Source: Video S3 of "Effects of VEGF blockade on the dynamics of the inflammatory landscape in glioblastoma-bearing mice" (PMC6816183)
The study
The authors graft DsRed-expressing GL261 glioma cells into the cortex of Thy1-CFP//LysM-EGFP//CD11c-EYFP reporter mice and image the tumour through a cranial window by two-photon microscopy, with or without the anti-VEGF antibody bevacizumab, at days 21 and 28 after grafting.

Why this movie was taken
It is one of the intravital time-lapse recordings made to watch individual immune cells in the living, anaesthetised mouse. Single panel. Red: DsRed tumour cells. Green: LysM-EGFP, in peripheral myelomonocytic cells (neutrophils, infiltrating monocytes and their progeny). Yellow: CD11c-EYFP, in a subset of microglia and in dendritic cells. Vessels were labelled with injected quantum dots, shown in magenta in other movies of the set. Treatment and day are not stated for this movie. Time-lapses were taken either every 5 min over 3 h or at 0.2 Hz over 20 min; which applies here is not stated, and playback frames may not match acquisition time points. No clock or scale bar.

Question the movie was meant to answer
How do LysM-EGFP and CD11c-EYFP cells behave over time, and in relation to one another, in the tumour?

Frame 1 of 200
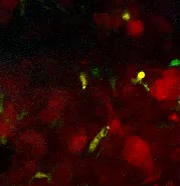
This is a living glioblastoma in mouse cortex, where DsRed tumour cells share the tissue with two overlapping populations of myeloid cells. The same field forms part of the paper's Video S1, described as an untreated mouse at day 28, so this is probably the late, untreated tumour. LysM-EGFP marks cells that come from the blood: neutrophils, monocytes and their progeny. In other work, tumour chemokines draw these cells in and many become macrophages. CD11c-EYFP marks some activated resident microglia and dendritic cells; in the core of this tumour model, three quarters of CD11c-EYFP cells were microglia by Iba1 staining (PMC4872227). The movie asks whether the two populations patrol, settle or meet.

At the start, the tumour is loosely packed, with large rounded DsRed cells and a few tapered ones on either side of a broad band almost free of DsRed. In the wider field the band continues into other dark, branching channels, as an unfilled vessel lumen would. CD11c-EYFP cells outnumber LysM-EGFP cells. One has a bright round body with short processes, one reaching toward a tumour cluster; others are elongated or compact, and a long one ends against a tapered tumour cell. The branched forms are probably microglia, but shape cannot settle origin. Only two LysM-EGFP cells are clear: one beside the tumour cluster, and a fainter one, perhaps deeper, a short gap from an elongated CD11c-EYFP cell. That pair is worth following; proximity alone does not show contact.

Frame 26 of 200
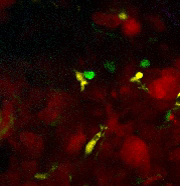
The LysM-EGFP cells are patrolling while the CD11c-EYFP cells hold their ground and probe with their processes. The LysM-EGFP cell at the tumour cluster crawls steadily until it lies just beside the round-bodied CD11c-EYFP cell, about one body length every ten frames, much farther than the slight drift shared by the tumour cells. Its path is nearly straight along the dark band's edge, so it may be crawling on a vessel wall rather than migrating through tumour.

The faint LysM-EGFP cell of the pair brightens, probably as it moves into the imaged depth. It then closes the gap, stretches against the CD11c-EYFP cell, rounds up and stays. Its partner grows a side branch. Arrest after arrival suggests adhesion or local signalling, though nothing here shows exchange.

The long CD11c-EYFP cell keeps its body in place while its tip forks and reshapes near the tapered tumour cell, as in surveillance. Other LysM-EGFP cells appear, one beside a small DsRed fragment. Straight LysM-EGFP streaks, round cells and a row of three faint bodies each flash once in and beside the dark band. The streaks are probably cells swept along in blood and smeared during scanning, so the band is probably a vessel, though it carries no vessel label.

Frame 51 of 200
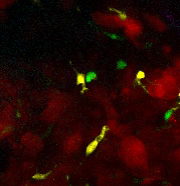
The LysM-EGFP cells now behave in two ways: one keeps patrolling while another stays with its CD11c-EYFP neighbour. The patroller leaves the round-bodied CD11c-EYFP cell without stopping and crawls steadily toward the settled pair, so passing close by is not enough to arrest it. The paired LysM-EGFP cell stays, shifting from round to lobed, while its partner rounds up and extends a thin process on the opposite side. The partner is therefore still probing elsewhere; the lasting pairing suggests adhesion, though shared attraction to one spot could also explain it.

Beside the DsRed fragment, a LysM-EGFP cell grows brighter and more compact as a CD11c-EYFP process reaches it, perhaps both drawn to tumour debris; uptake is not visible. The uppermost CD11c-EYFP cell extends a process over its tumour neighbour and keeps it out.

Three aligned LysM-EGFP bodies appear once in the dark band and are gone by the next view, strengthening the case for blood flow; they could be three cells or one captured repeatedly during scanning.

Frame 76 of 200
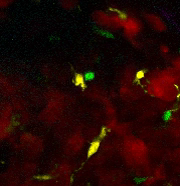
The pairing holds while the patroller fades, so this LysM-EGFP traffic does not end in general clustering. The patroller creeps toward the pair, then dims until it is barely traceable before reaching it, probably by shifting out of the best-imaged depth. The paired LysM-EGFP cell becomes rounder and more compact against its partner, whose lower process thickens and reshapes. That favours a stable local contact, though a shared niche remains possible.

The CD11c-EYFP cells keep surveying from fixed bodies. The round-bodied one sends out and withdraws short branches while its main process lengthens along the tumour cluster, then looks thinner and beaded. The long one now shows a fine process behind its body, so it probes at both ends. Below the tumour cluster, the DsRed fragment fades while the LysM-EGFP cell beside it dims, then brightens and rounds up; depth change is the simpler reading, since no DsRed is seen inside the cell.

More LysM-EGFP cells pass through: some appear only once in the dark band, as round bodies or streaks, as in flowing blood. Another lingers near the tumour cluster through several views before disappearing. An elongated one stays along the band's far margin, beside the upper tumour cells, perhaps adhering to a vessel wall.

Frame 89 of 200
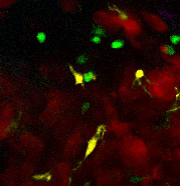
The pair is tightening into a more intimate contact. The CD11c-EYFP partner thickens its process pointing toward the dark band, and CD11c-EYFP signal then appears on the far side of the LysM-EGFP cell, which turns from round to lobed. The partner is probably reaching around it, though overlap in depth is possible and engulfment is not shown. By contrast, the LysM-EGFP cell below the tumour cluster fades from view while the CD11c-EYFP process beside it remains. The DsRed fragment there had already faded, so a change of depth may hide the cell rather than end the contact.

The patroller, still traceable as a faint LysM-EGFP cell on the same path, brightens and glides past the pair without joining.

Several round LysM-EGFP cells appear in the dark band for single views, as expected of blood flow. One instead is retained at a small DsRed body at the band's edge and begins to edge across it, while the elongated cell creeps along the opposite margin, suggesting adhesion to a vessel wall. A faint LysM-EGFP cell also appears below the pair, among the tumour cells. The round-bodied CD11c-EYFP cell retracts one branch while extending another over the tumour cluster.

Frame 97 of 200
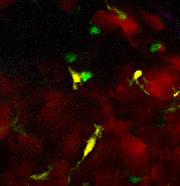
The LysM-EGFP cells at the dark band's margin are crawling, and one crosses a small DsRed body without carrying it off. The cell begins on one side, overlaps the body, then emerges on the other while the DsRed body stays put. The mixed signal is therefore probably overlap in depth, which argues against uptake of the whole body. The patroller creeps along the margin past the tip of the paired CD11c-EYFP cell's process, while the elongated cell on the far margin holds position. Crawling and arrest both fit adhesion to a vessel wall; the bright cells in the band are gone within a few views, as flow predicts.

The pair persists. The tip of CD11c-EYFP signal beyond the LysM-EGFP cell fades as the partner extends its lower process, but mixed signal still lies across the LysM-EGFP cell. The partner has therefore probably drawn back only the end of its arm, and the contact continues without evidence of engulfment. The faint LysM-EGFP cell among the tumour cells below them creeps a short way toward the band, pauses, then vanishes, probably out of the imaged depth.

The long CD11c-EYFP cell's looped tip collapses into short spikes, consistent with continued probing.

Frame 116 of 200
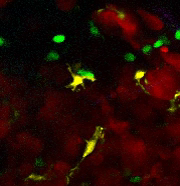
The CD11c-EYFP partner is renewing and enlarging its contact with the LysM-EGFP cell. It extends a process that lengthens and thickens along the LysM-EGFP cell, which finally flattens against it, while faint CD11c-EYFP signal appears on the other side. The partner also sprouts short branches elsewhere. Actin-driven protrusion and adhesion probably build this cradle; the LysM-EGFP cell remains bright and distinct, so engulfment is not shown.

Two LysM-EGFP cells crawl slowly the same way along the dark band's margin. One moves clear of the small DsRed body, which stays behind, further weakening the case for uptake. A third stretches but holds its place. Brighter cells come in bursts and vanish by the next view, so arrested, crawling and probably flowing cells coexist. Two also flash once deep among the tumour cells, where single bright cells flashed at several earlier moments along one oblique line, as in a small branch vessel.

The round-bodied CD11c-EYFP cell broadens and withdraws a side branch but keeps its processes at the tumour cluster.

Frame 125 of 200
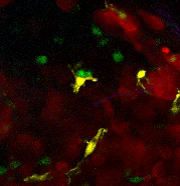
The CD11c-EYFP partner is remodelling its processes while it keeps hold of the LysM-EGFP cell. Its short branches away from the contact draw together into one stout process, whereas the arm along the LysM-EGFP cell persists. The LysM-EGFP cell changes from flattened to bilobed but neither leaves nor fades, so it remains active in a stable contact, still without evidence of engulfment. Adhesion probably anchors the arm while actin turnover reshapes the free side.

Two LysM-EGFP cells each crawl about one body length in the same direction along the dark band's margin, against the slight tissue drift, while a third holds its place. The brightest cells vanish by the next view. This again fits crawling and arrest on a vessel wall beside flow.

The long CD11c-EYFP cell's frayed tip resolves into a slender hook, and the uppermost one swaps a lateral process for an upward one, both consistent with surveillance. A faint thread comes into view across the tumour cells. Its signal matches the vessel-label channel of the companion movies and not Thy1-CFP, so an axon is unlikely; it could be a thin labelled vessel or a fibre such as collagen.

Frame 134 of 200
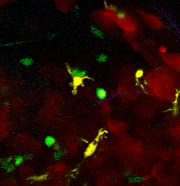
The CD11c-EYFP partner is shifting its grip without releasing its LysM-EGFP cell. The arm on the tumour-cluster side thins to a fine tip, the opposite arm thickens, and the free lower process spreads and then narrows to a knobbed stalk. The LysM-EGFP cell flattens from its bilobed shape but stays distinct, so the contact outlasts its individual processes.

Two LysM-EGFP cells crawl more than one body length along the dark band, while a third elongates in place. Single-view streaks again fit flow. Another LysM-EGFP cell, deeper in the tumour, crawls the opposite way toward the long CD11c-EYFP cell, so no single direction guides them all.

Three bright, round LysM-EGFP cells, or one cell caught repeatedly during scanning, appear suddenly among the tumour cells, probably carried in by a capillary rather than crawling. They line up on the oblique route used by earlier single-view cells, which points toward the dark band and suggests a branch vessel joining it. The nearest lies beside the faint thread, whose direction differs from this route, so the thread need not be that vessel. Its yellowish core may be signal overlap rather than CD11c expression.

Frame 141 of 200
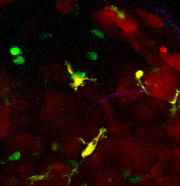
The CD11c-EYFP partner is withdrawing its free side while keeping its LysM-EGFP cell. Its knobbed lower stalk shrinks to stubs, but the arms flanking the contact remain, and the LysM-EGFP cell becomes bilobed without leaving. Contact probably stabilises those arms. Another LysM-EGFP cell appears at an arm's tip for one view and is gone by the next, so touch alone does not capture passers-by.

Along the dark band, one LysM-EGFP cell crawls about a body length and another pauses before creeping the same way; a third stays put. A bright cell appears beside the creeping one and remains for a second view, perhaps a flowing cell slowing or arresting.

Deeper, two LysM-EGFP cells crawl the opposite way; the fainter reaches the long CD11c-EYFP cell's rear process. The brighter advances along the same oblique route as the three bright round cells, which vanish abruptly. Fast carriage and slow crawling on one path fit a small vessel with a cell adhering inside it. The thread is far narrower than these cells and neither crawler follows it.

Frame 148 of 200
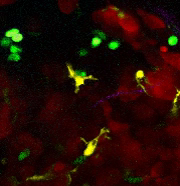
The dark band is sorting LysM-EGFP cells into arrested, rolling or crawling, and flowing states. The bright arrival noted last time and its neighbour stay side by side through every view, which supports arrest. A fainter LysM-EGFP cell covers three or more body lengths within about five views, comes alongside them and continues past, so neither cell holds it. That is several times faster than the steady crawlers, so it is probably rolling or loosely tethered. Another advances about one body length the same way while a third holds its place. A long streak past the small DsRed body and bright round cells seen only once fit carriage in blood; adhesion to an endothelial wall probably separates these states.

The CD11c-EYFP partner regrows its lower process as a knobbed stalk, so its earlier withdrawal was turnover, not lasting loss of that side. Its two arms still flank the LysM-EGFP cell, which becomes more compact but remains distinct.

Deeper, a faint LysM-EGFP cell moves from the long CD11c-EYFP cell's rear process to just behind its body. Contact is possible, but whether it will stay is open.

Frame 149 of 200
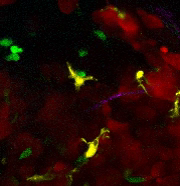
The LysM-EGFP cells in and beside the dark band separate clearly in this single step into transient and retained cells. The bright round ones all disappear at once, including the overlapping pair near the arrested neighbours and the cell near the small DsRed body, while the dimmer, irregular ones keep their places. That favours transport away in blood for the first group and adhesion, probably to endothelium, for the second. The brightness difference might reflect neutrophils versus monocytes, since neutrophils usually carry more LysM-EGFP, but depth could also explain it. The unsmeared outlines of the round single-view cells suggest slow movement or a brief pause during the scan, unlike the streaks.

The CD11c-EYFP partner shortens its regrown lower stalk to a broad stub yet keeps both arms beside its LysM-EGFP cell, so its free side turns over faster than its contact. Deeper, the faint LysM-EGFP cell remains behind the long CD11c-EYFP cell's body, too briefly to call it arrested.

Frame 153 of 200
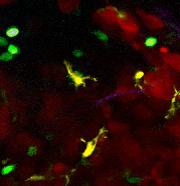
The paired LysM-EGFP cell is working its way across its CD11c-EYFP partner's arm rather than sitting passively between the two. It flattens, and its signal appears on both sides of the arm in the last two views, so it probably squeezes over or under it. Each cell is therefore reshaping the contact, and I may have credited the partner too much for building the cradle. The partner's broad lower stub splits into short spikes as its free side turns over again.

Along the dark band, the three clustered LysM-EGFP cells separate: the brightest holds its place while both neighbours creep away, so its arrest does not hold them. Another crawls the same way. Passing cells appear first as streaks, then as sharp round bodies, suggesting uneven flow. Their mixed-signal cores are probably bleed-through from intense EGFP.

Deeper, one LysM-EGFP cell rounds up while advancing toward the long CD11c-EYFP cell, whose faint LysM-EGFP neighbour stays behind its body but dims, perhaps changing depth.

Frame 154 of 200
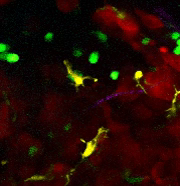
Blood is probably delivering another burst of LysM-EGFP cells: several sharp, round ones are new at once, three along the dark band and three packed near the tumour cells at its far side, while the brightest earlier ones are gone. One bright cell's departure exposes a dimmer LysM-EGFP cell at almost the same spot, probably adherent and hidden until now. Two other dim cells along the band hold their places. Where cells crowd together at the band's other end, the bright ones change position by about a body length, so I cannot tell crawling from replacement.

The paired LysM-EGFP cell still shows on both sides of its CD11c-EYFP partner's arm, supporting a shared, stable contact; none of the new arrivals joins it. The round-bodied CD11c-EYFP cell extends a straighter, longer process to the thread, as in surveillance.

Deeper, the faint LysM-EGFP cell behind the long CD11c-EYFP cell almost disappears, probably by changing depth, so lasting contact there looks less likely.

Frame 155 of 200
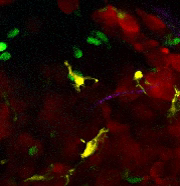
The LysM-EGFP burst clears in this one step while the retained cells stay, again favouring delivery by blood past cells adhering to a vessel wall. The sharp, round cells near the pair are gone, as is the packed trio by the far tumour cells, where one elongated cell and a fainter neighbour now lie. The dim cell above the paired CD11c-EYFP cell keeps its place but becomes brighter and more compact. Brightness can therefore change within a retained cell, probably with depth, so it is a weaker guide to neutrophil versus monocyte identity than I suggested. A new elongated cell lies against another retained one; whether it has arrested or is passing is open.

The paired LysM-EGFP cell still shows on both sides of its partner's arm, while the partner's lower spike broadens into a foot: a stable contact beside continuing protrusion. The long CD11c-EYFP cell's forked tip narrows, as in surveillance. Deeper, one of two faint LysM-EGFP cells between this cell and the brighter crawler drops out of view while the other persists. One missing view is too little to say that it has left the imaged depth.

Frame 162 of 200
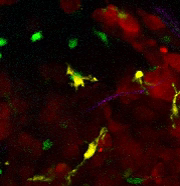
The LysM-EGFP cells in the dark band show that arrest can be temporary. The dim cell above the pair, which I had treated as retained, steadily crawls away from its CD11c-EYFP neighbour by about a body length and rounds up, while the cell at the upper tumour margin stays put. The elongated cell that lay against that margin cell is gone by the next view, so it was passing. Bright cells also flash twice at nearly one spot between the pair and the round-bodied CD11c-EYFP cell, where the oblique deep route meets the band; neither joins either cell.

The CD11c-EYFP partner shortens its long arm into a thick, forked stub but keeps its LysM-EGFP cell, so the contact does not depend on the arm's full length. The long CD11c-EYFP cell's rear process becomes continuous with a branched tip, probably its own, extending its reach. A small DsRed body comes into view against its flank; uptake is not resolved.

The deeper LysM-EGFP cell crawls steadily on along the oblique route, with a fainter one ahead. Two bright cells flash there for one view, one almost beside the crawler, which supports slow crawling inside a vessel that also carries flow.

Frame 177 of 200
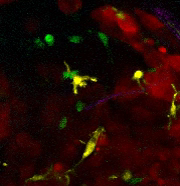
The paired LysM-EGFP cell is sliding across the base of its CD11c-EYFP partner's arm without letting go. It starts mostly between arm and body, then pushes a lobe steadily out along the far side, while the arm slims, briefly doubles and becomes a single thin strand. The partner regrows its lower process. So the contact is mobile yet durable, probably with adhesions renewed as both cells move, and the LysM-EGFP cell's growing exposure again argues against engulfment.

Deeper, two LysM-EGFP cells crawl the same way, past the long CD11c-EYFP cell's flank. The leader brightens and nears the end of the thread, and the follower reaches almost where the leader was at the start. Bright cells flash on this same route, including a row of three just behind the follower, so both are probably crawling inside a small vessel that runs toward the dark band.

In the dark band, the LysM-EGFP cell that had crawled away now stays put, so crawling and arrest alternate. The margin cell changes more: it keeps its body in place but sends a thin process with a knobbed tip across the band, as a firmly adhered, spreading cell might. Another persistent LysM-EGFP cell, deep in the tumour, lies beside a CD11c-EYFP body that brightens, perhaps a second pair.

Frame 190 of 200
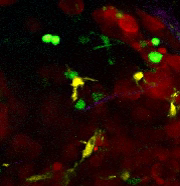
Two deeper LysM-EGFP cells keep crawling along what is probably a shared vessel. The leader slows near the thread's end, then moves on by nearly two body lengths in all, and the follower advances steadily into the place just vacated, rounding up and brightening. Their route is the one on which bright cells have flashed, and the leader's path begins to separate from the thread, so the vessel, not the thread, is the likelier guide. A chemokine gradient could act as well.

The CD11c-EYFP partner draws its ragged lower branches into one long stalk whose tip almost meets the follower, while its arm beyond the paired LysM-EGFP cell shortens and fades. That LysM-EGFP cell becomes more compact but stays, so the contact outlasts most of this arm. Whether the stalk responds to the follower or meets it by chance is open.

In the dark band, one LysM-EGFP cell pauses, then creeps toward the margin cell, which stays spread with its thin process across the band. A large, bright arrival beside the small DsRed body remains for several views, creeping only slightly, which fits adhesion after delivery by blood, whereas a streak and a touching round pair are new in the latest view. The possible second pair also holds.

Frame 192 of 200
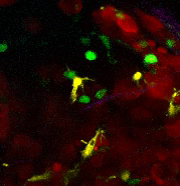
The following LysM-EGFP cell slides past the tip of the CD11c-EYFP partner's stalk and comes to lie along its side, so whether it will stop there or move on is open. It advances by about half a body, changing from round to oval, with little progress in the last view, while the leader creeps on slightly ahead of it. The stalk broadens and lengthens a little but does not turn toward it. Both cells remain on the shared route toward the dark band, again fitting a small vessel or a chemokine cue, while the paired LysM-EGFP cell stays at the partner's other end. Nearness alone has not yet recruited a second partner.

The large, bright LysM-EGFP arrival creeps away from the small DsRed body by about half its own width, flattening slightly, which probably reflects crawling after adhesion. In the dark band, the touching pair and the streak disappear within one view, and a new bright round cell appears in the latest, consistent with further delivery by blood. The margin cell holds its place.

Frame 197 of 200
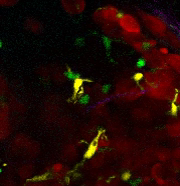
The following LysM-EGFP cell has stopped beside the CD11c-EYFP partner's stalk. It holds its place while the leader creeps on alone toward the dark band, drawing away from the thread and dimming, and the stalk splays into fine branches, some lying against the follower. The partner may be probing it, but whether contact caused the arrest is open; a vessel wall could still lie between them. The original paired LysM-EGFP cell flattens along the partner's upper side and stays.

The large, bright LysM-EGFP cell broadens in place, then vanishes in one step. That fits detachment into flow better than onward crawling, so its adhesion was probably temporary. A smaller round cell appears only in the latest view, near the round-bodied CD11c-EYFP cell, whose process has lengthened to the thread.

In the dark band, the margin cell stays put, but its dim neighbour reverses and creeps away. A bright cell beside that neighbour and a streak are gone by the next view, as expected of blood flow.

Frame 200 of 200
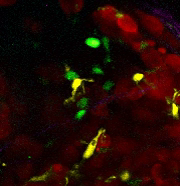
The follower LysM-EGFP cell is loosening from the CD11c-EYFP partner's stalk, so the stop noted last time looks like a pause rather than capture. It backs off by a fraction of its body while the stalk's fine branches gather into a main process and a thin side strand, opening a gap. The leader creeps the other way, now about a body length clear of the thread and close to the dark band. Meanwhile the original paired LysM-EGFP cell rounds up but stays, leaving this the movie's one clearly durable contact, probably maintained by renewed adhesion.

A bright LysM-EGFP cell appears behind the follower, on the ground the follower has just crossed. Slow crawlers and sudden bright arrivals thus share this route to the end, which favours a small vessel joining the dark band; arrival from another depth is still possible.

In the dark band, the margin cell holds while its dim neighbour moves off and fades. Two new LysM-EGFP cells appear in the last view, consistent with continued delivery by blood. Overall, LysM-EGFP cells mostly travel or pause, while CD11c-EYFP cells survey from fixed bodies and seldom retain visitors.

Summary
In this glioblastoma, blood-derived LysM-EGFP cells circulate, crawl and pause near CD11c-EYFP cells that survey from nearly fixed bodies. The field is part of the paper's Video S1, labelled untreated, day 28. Two LysM-EGFP cells are clear at frame 1. By frame 26, one has crawled along the edge of a dark band and the other has joined a CD11c-EYFP cell beside it. That pair lasts to frame 200: its LysM-EGFP member shifts across its partner, probably by renewing adhesions, while the partner grows and withdraws processes. Other CD11c-EYFP cells also remodel their processes, as in surveillance.

LysM-EGFP cells cross the band throughout, as single-view streaks and round bodies. Cells retained there rise from about one to about three per frame by frames 89-155, when bursts also occur. A second, oblique route through the tumour carries bright single-view cells from frame 43 and slow crawlers later, and meets the band near the pair. Both are probably unlabelled vessels. Tumour cells mostly keep their places. Depth changes may explain some appearances and losses.

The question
The movie answers the question partly. LysM-EGFP cells change state: they crawl (frames 1-134), arrest temporarily (148-177), spread on the band's margin (171-200) and probably pass in blood. CD11c-EYFP cells keep their bodies in place while their processes turn over, as reported for this model (PMC4872227). Most encounters are brief: the patroller passes two CD11c-EYFP cells (26-97), and the follower pauses, then loosens (192-200). Many may not be direct contacts, since the mobile cells are probably inside vessels. One close association persists from about frame 14 to 200; a deep second pair is uncertain. The frames do not resolve membrane contact, signalling or engulfment.

Two hundred distinct views exceed the 36 of the slow schedule and fit 0.2 Hz, about 17 minutes. Crawlers cover a body length in about ten frames, then roughly 12 µm/min for a 10 µm cell, close to monocyte patrolling in microvessels (PMC5742122). This timing is inferred. A single untreated site cannot show what bevacizumab does.

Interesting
First, the paired LysM-EGFP cell moves from one flank of its CD11c-EYFP partner (frame 97) across its upper side (148-162) to the opposite flank (200). This could be mobile adhesion that permits signalling or antigen transfer; occasional lasting contacts between LysM-EGFP and CD11c-EYFP cells are known in this model at day 28 (PMC4872227). I am fairly sure of the association, but not its function. Volumetric imaging, integrin blockade and calcium reporters could test it.

Second, a following LysM-EGFP cell enters the place its leader vacates (177-190), on the route where bright cells flash (43-200). A branch vessel explains both. The nearby thread, which lacks Thy1-CFP's signal, diverges from this route by about a body length at frame 200. Confidence is fairly high for the shared route and moderate for the vessel. Plasma dye with endothelial labelling, then chemokine-receptor blockade, could test it.

Third, LysM-EGFP cells appear in bursts beside cells that arrest, later crawl, or spread a long process across the band (148-177). Uneven flow or local endothelial activation could cause this. Confidence is moderate, because the dark band lacks vessel label. Fast imaging with plasma dye, endothelial adhesion-molecule blockade and Ly6G labelling could test it.

